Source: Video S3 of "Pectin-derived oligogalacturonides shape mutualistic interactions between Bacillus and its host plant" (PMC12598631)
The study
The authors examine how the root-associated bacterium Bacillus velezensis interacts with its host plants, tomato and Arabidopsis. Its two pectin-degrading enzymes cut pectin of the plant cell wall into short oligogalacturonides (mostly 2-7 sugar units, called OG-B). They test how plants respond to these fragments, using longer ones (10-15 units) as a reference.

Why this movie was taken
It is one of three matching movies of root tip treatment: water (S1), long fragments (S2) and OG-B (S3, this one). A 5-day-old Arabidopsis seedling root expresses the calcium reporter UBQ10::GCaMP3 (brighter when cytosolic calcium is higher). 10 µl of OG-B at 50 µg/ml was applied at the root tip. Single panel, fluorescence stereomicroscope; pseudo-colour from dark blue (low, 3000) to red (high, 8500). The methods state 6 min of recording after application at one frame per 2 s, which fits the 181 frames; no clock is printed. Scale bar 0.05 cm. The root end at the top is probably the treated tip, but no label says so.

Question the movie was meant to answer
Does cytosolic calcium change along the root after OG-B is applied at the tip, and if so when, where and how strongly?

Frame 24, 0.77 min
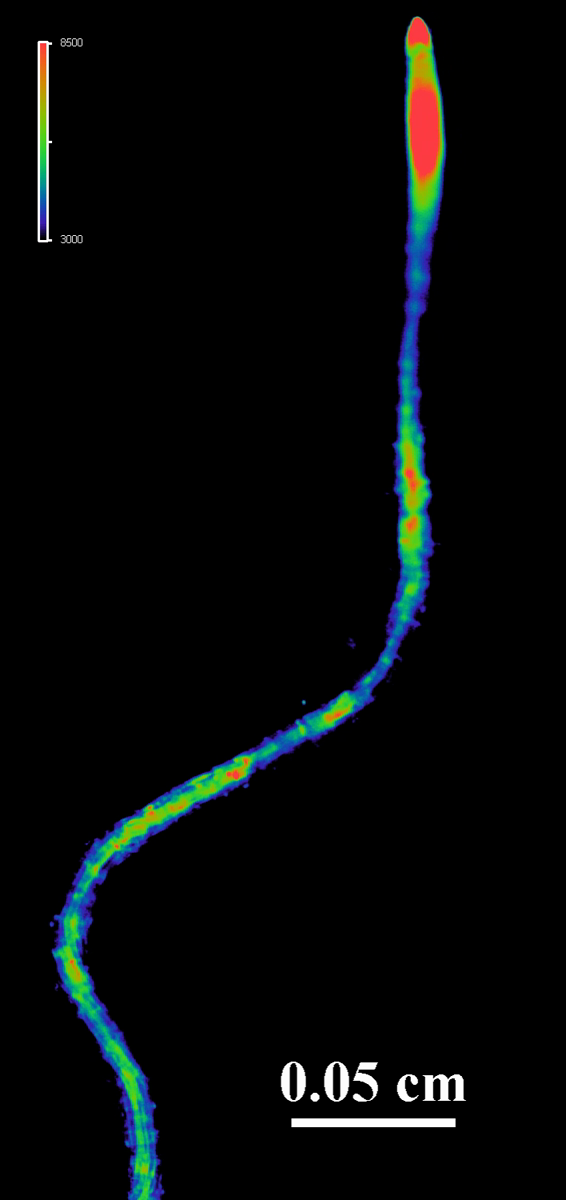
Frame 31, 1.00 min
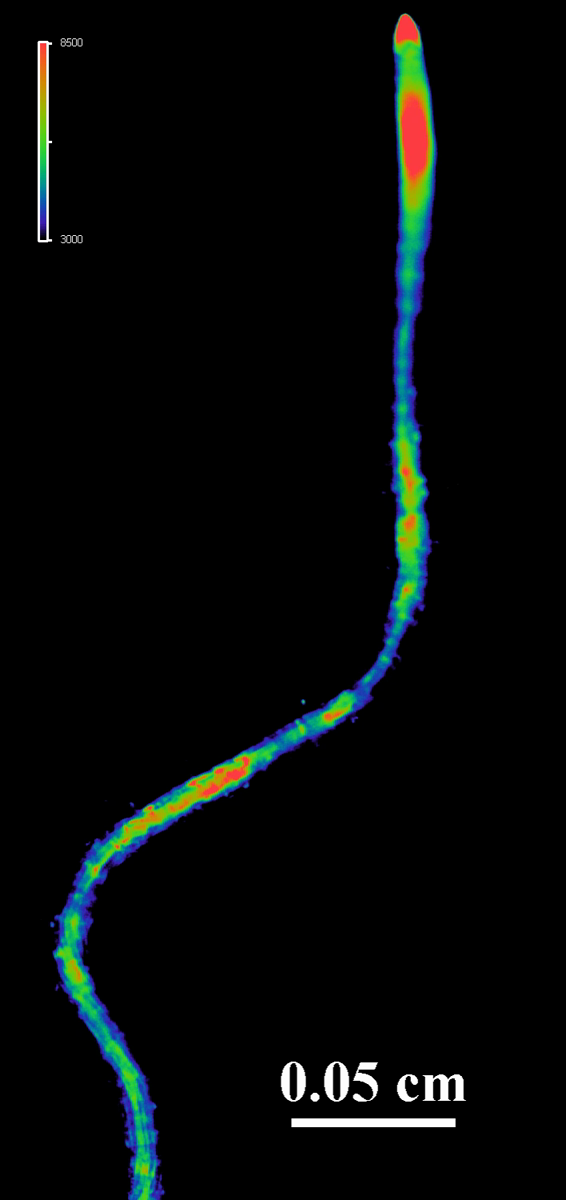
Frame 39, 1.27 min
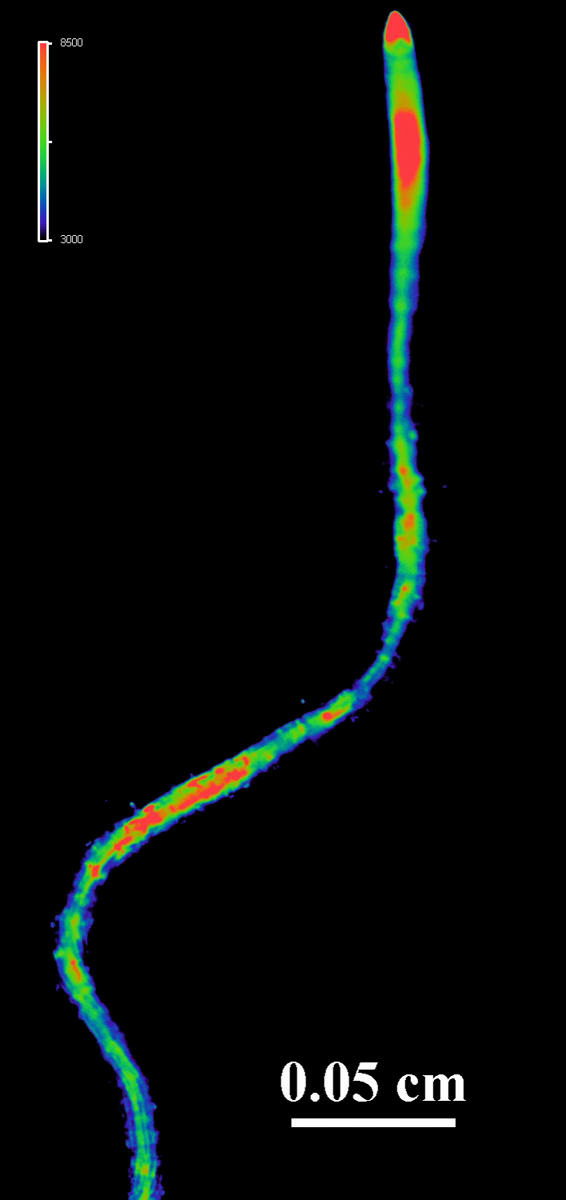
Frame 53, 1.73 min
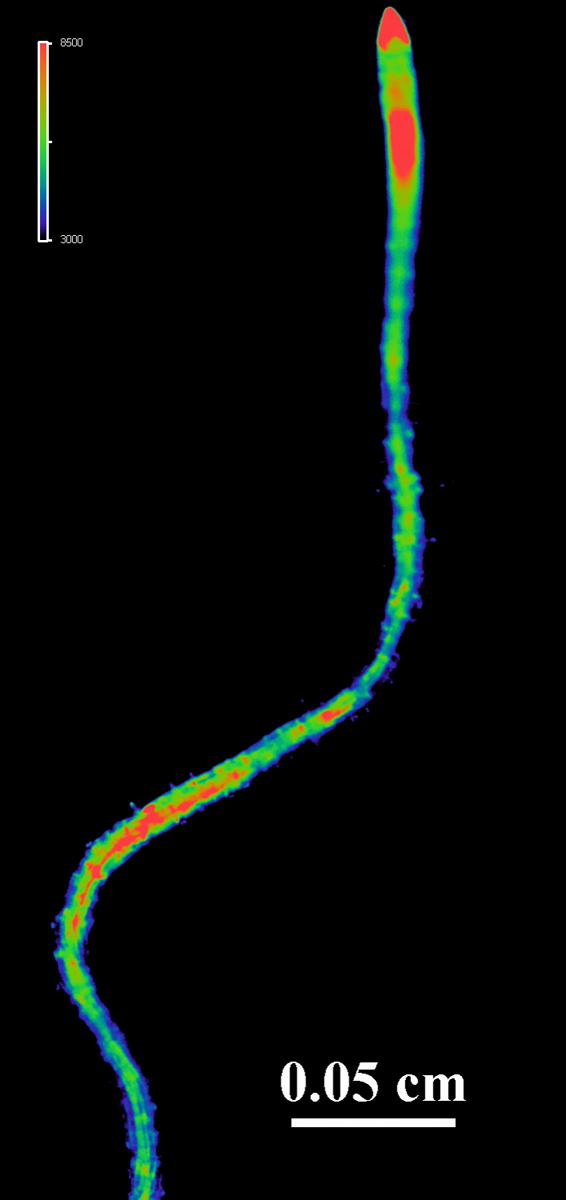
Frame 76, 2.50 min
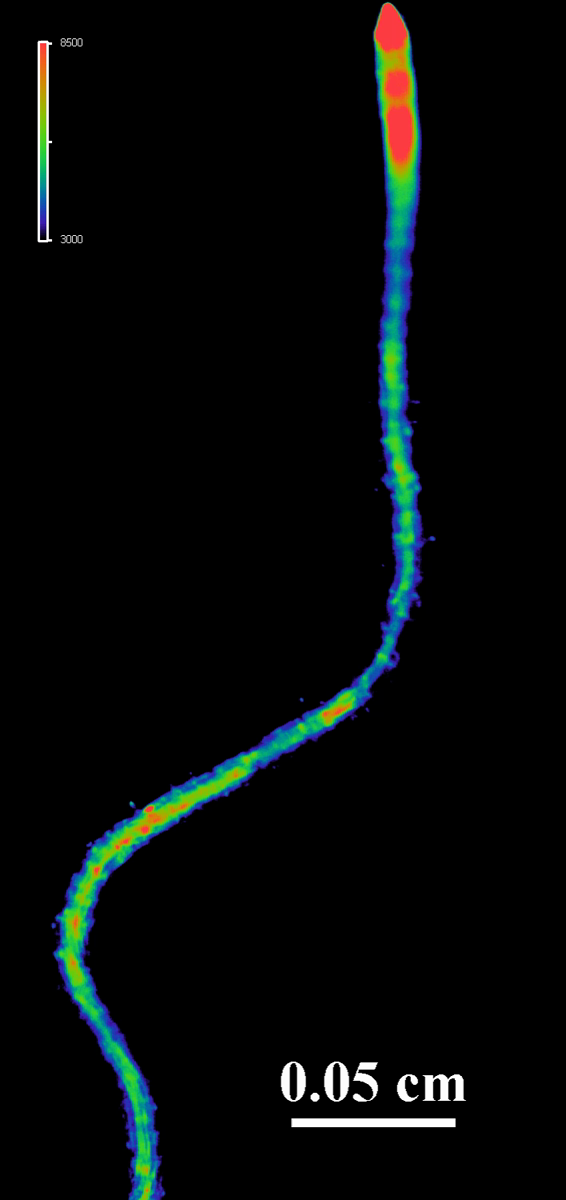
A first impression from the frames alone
The mature-root calcium activity may slow down and spread out rather than stall, reaching about 4.1 mm. Seen: the strongest GCaMP3 site is near 2.65 mm at about 1.0 min, 2.9 mm at about 1.3 min and 3.1-3.3 mm at 1.7-2.0 min. The stretch at about 3.2-3.8 mm then stays brighter than at the start. A site near 3.75 mm is bright at about 4.0-4.6 min, and one near 4.1 mm at about 4.1-5.1 min. In order, these sites fit one shootward spread falling from about 10-15 µm/s to only a few µm/s on average. The notes called the front stalled and the late sites independent. Inference: a self-sustaining relay should hold its speed, whereas slowing fits diffusion of a ligand or secondary signal, capillary liquid, or a relay losing strength. According to the notes, the water-treated root lacks strong activity here, so this is the part of the movie most likely to concern OG-B.

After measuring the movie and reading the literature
Root calcium rise fades; slow continuation not shown
In one root, calcium activity moved up the older root from about 2.5 to 3.35 mm at roughly 13-19 µm/s while weakening, and faint later spots further up could not be shown to be a slow continuation of it.

The claim was that calcium activity in the mature root keeps moving shootward after OG-B, ever more slowly, up to 4.1 mm. The test it needs, ordered rise times beyond 3.3 mm, came out against it: rho 0.30, p = 0.41 over 10 bins, and six late rises in 16 bins with rho 0.49, p = 0.33. With so few bins a weak trend cannot be excluded. The other tests named, more roots and a dye in the drop, cannot be run.

What is seen, in one of one OG-B roots, is a rise starting near 2.55 mm and moving to 3.34 mm between 0.70 and 1.47 min, in near-perfect order. Its speed is 13-19 µm/s depending on the measure. Its strength falls from 0.88 to 0.18 dF/F0 by 3.41 mm. Whether it also slows is undecided: half-rise times are straight, thresholds of 15-25% favour a slowing curve, 45-50% do not, and every block-bootstrap interval includes zero. The brightest site also does not step as the reader described; the absolute maximum stays near 2.88 mm from 1.7 to 4.0 min.

Late spots at 3.56, 3.71 and 4.08 mm are real but weak, about 15%. Extending either fit would have reached them by about 2 min. Joining them needs a two-minute wait and then a run above 10 µm/s. They are not mere background by my count: 6 of 16 bins against 1 of 35 in water, and 8 of 17 with long fragments, also unordered. With one root each, this is not a treatment effect. Movement may add to the 3.5-3.7 mm spots but hardly to the one at 4.08 mm.

Cause is untested. One diffusing ligand would need about 10,000 µm²/s or more, against 116 fitted for glutamate in PMC9586480. Relay with loss and surface wetting remain open.

Slow creep is not a mark of OG-B: it occurs at 1.15-1.64 mm in water and 3.65-3.98 mm with long fragments.

The paper plots one region at 0.26 cm, with OG-B above control in 10-12 roots (Fig. 3), and gives no speed, reach or order. The nearest opened work, ATP on root tips, already shows a wave weakening sub-apically and a partly autonomous zone (PMC10286661). What is left is a single-root description. 'Not real' here means the slowing spread to 4.1 mm, not the front or the spots.

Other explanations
1. One decelerating spread to 4.1 mm (the reader's reading): about 12%. For: the three spots named start in order of distance; low thresholds favour slowing at 2.55-3.33 mm. Against: no significant order over all bins; it must wait about two minutes near 3.4 mm, and then cover 0.15 mm in 0.23 min and 0.37 mm in 0.40 min, about 11 and 15 µm/s, not 'a few' (arithmetic).
2. Diffusion of one ligand: about 2%. Fits need about 59,000 µm²/s from the tip or 8,500-28,000 with a free origin; PMC9586480 fits 116 for glutamate.
3. Wetting or capillary liquid for the 2.5-3.35 mm part: about 40%. For: a 10 µl drop is millimetres wide (inference); patchy start. Against: no such rise in the water root, although wetting can differ between roots. No liquid edge or dye is visible.
4. Movement or focus as a contributor to the 3.5-3.7 mm spots: about 20%. For: shift and widening there. Against: the shift is largely one-sided brightening, neighbours shift little, and the 4.08 mm spot brightens without widening.
5. Flashes unrelated to treatment as the cause of the late spots: about 25%, lowered after the count. For: detrended bumps above 5% occur in 6 of 35 water bins. Against: 9 of 16 in the OG-B root, and 1 of 35 against 6 of 16 for lasting late rises. That is one root each, so root-to-root difference is not excluded.

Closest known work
Nearest, opened: PMC10286661. 1 mM ATP on an Arabidopsis GCaMP3 root apex over an air gap gives a later, smaller rise at 2.5 mm, read as a wave that diminishes sub-apically, with a partly autonomous sub-apical region. Same: reporter, tip application, weakening with distance. Differs: ATP, air gap, no response to control solution.
PMC6943698 (opened): earlier ATP study; apical and sub-apical signatures may be independent, but an apical rise can drive a sub-apical one.
PMC9586480 (opened): local waves in cotyledons that slow as square root of time, D 116 µm²/s; the model the finding needs. Differs: leaves, wounding, amino acids.
PMC12187931 (opened): regional calcium waves in roots after laser ablation.
PMC9871814 (abstract only): GCaMP3 roots in a dual-flow chip.
PMC11684076 (abstract only): wall-associated kinases not required for OG signalling.
Left as new: only a single-root measurement of speed, fading distance and late spots after OG-B; I found no paper giving these for OGs in these searches.

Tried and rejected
Linear, quadratic and square-root-of-time fits on half-rise, peak and eight fixed thresholds; results depend on threshold, so my first wording 'constant speed' was withdrawn. Fixed-rule count of late rises in all three movies, which went against my first view that water shows the same flashes. Width and centre checks for movement. Integrated signal in place of bright core: same lack of order beyond 3.33 mm. The first kymograph lost the tip in early frames; the strip was widened below 1.5 mm. A diffusion law for the slow water spread is not supported: a straight line fits at least as well. One part of a check crashed and was rerun in a check.

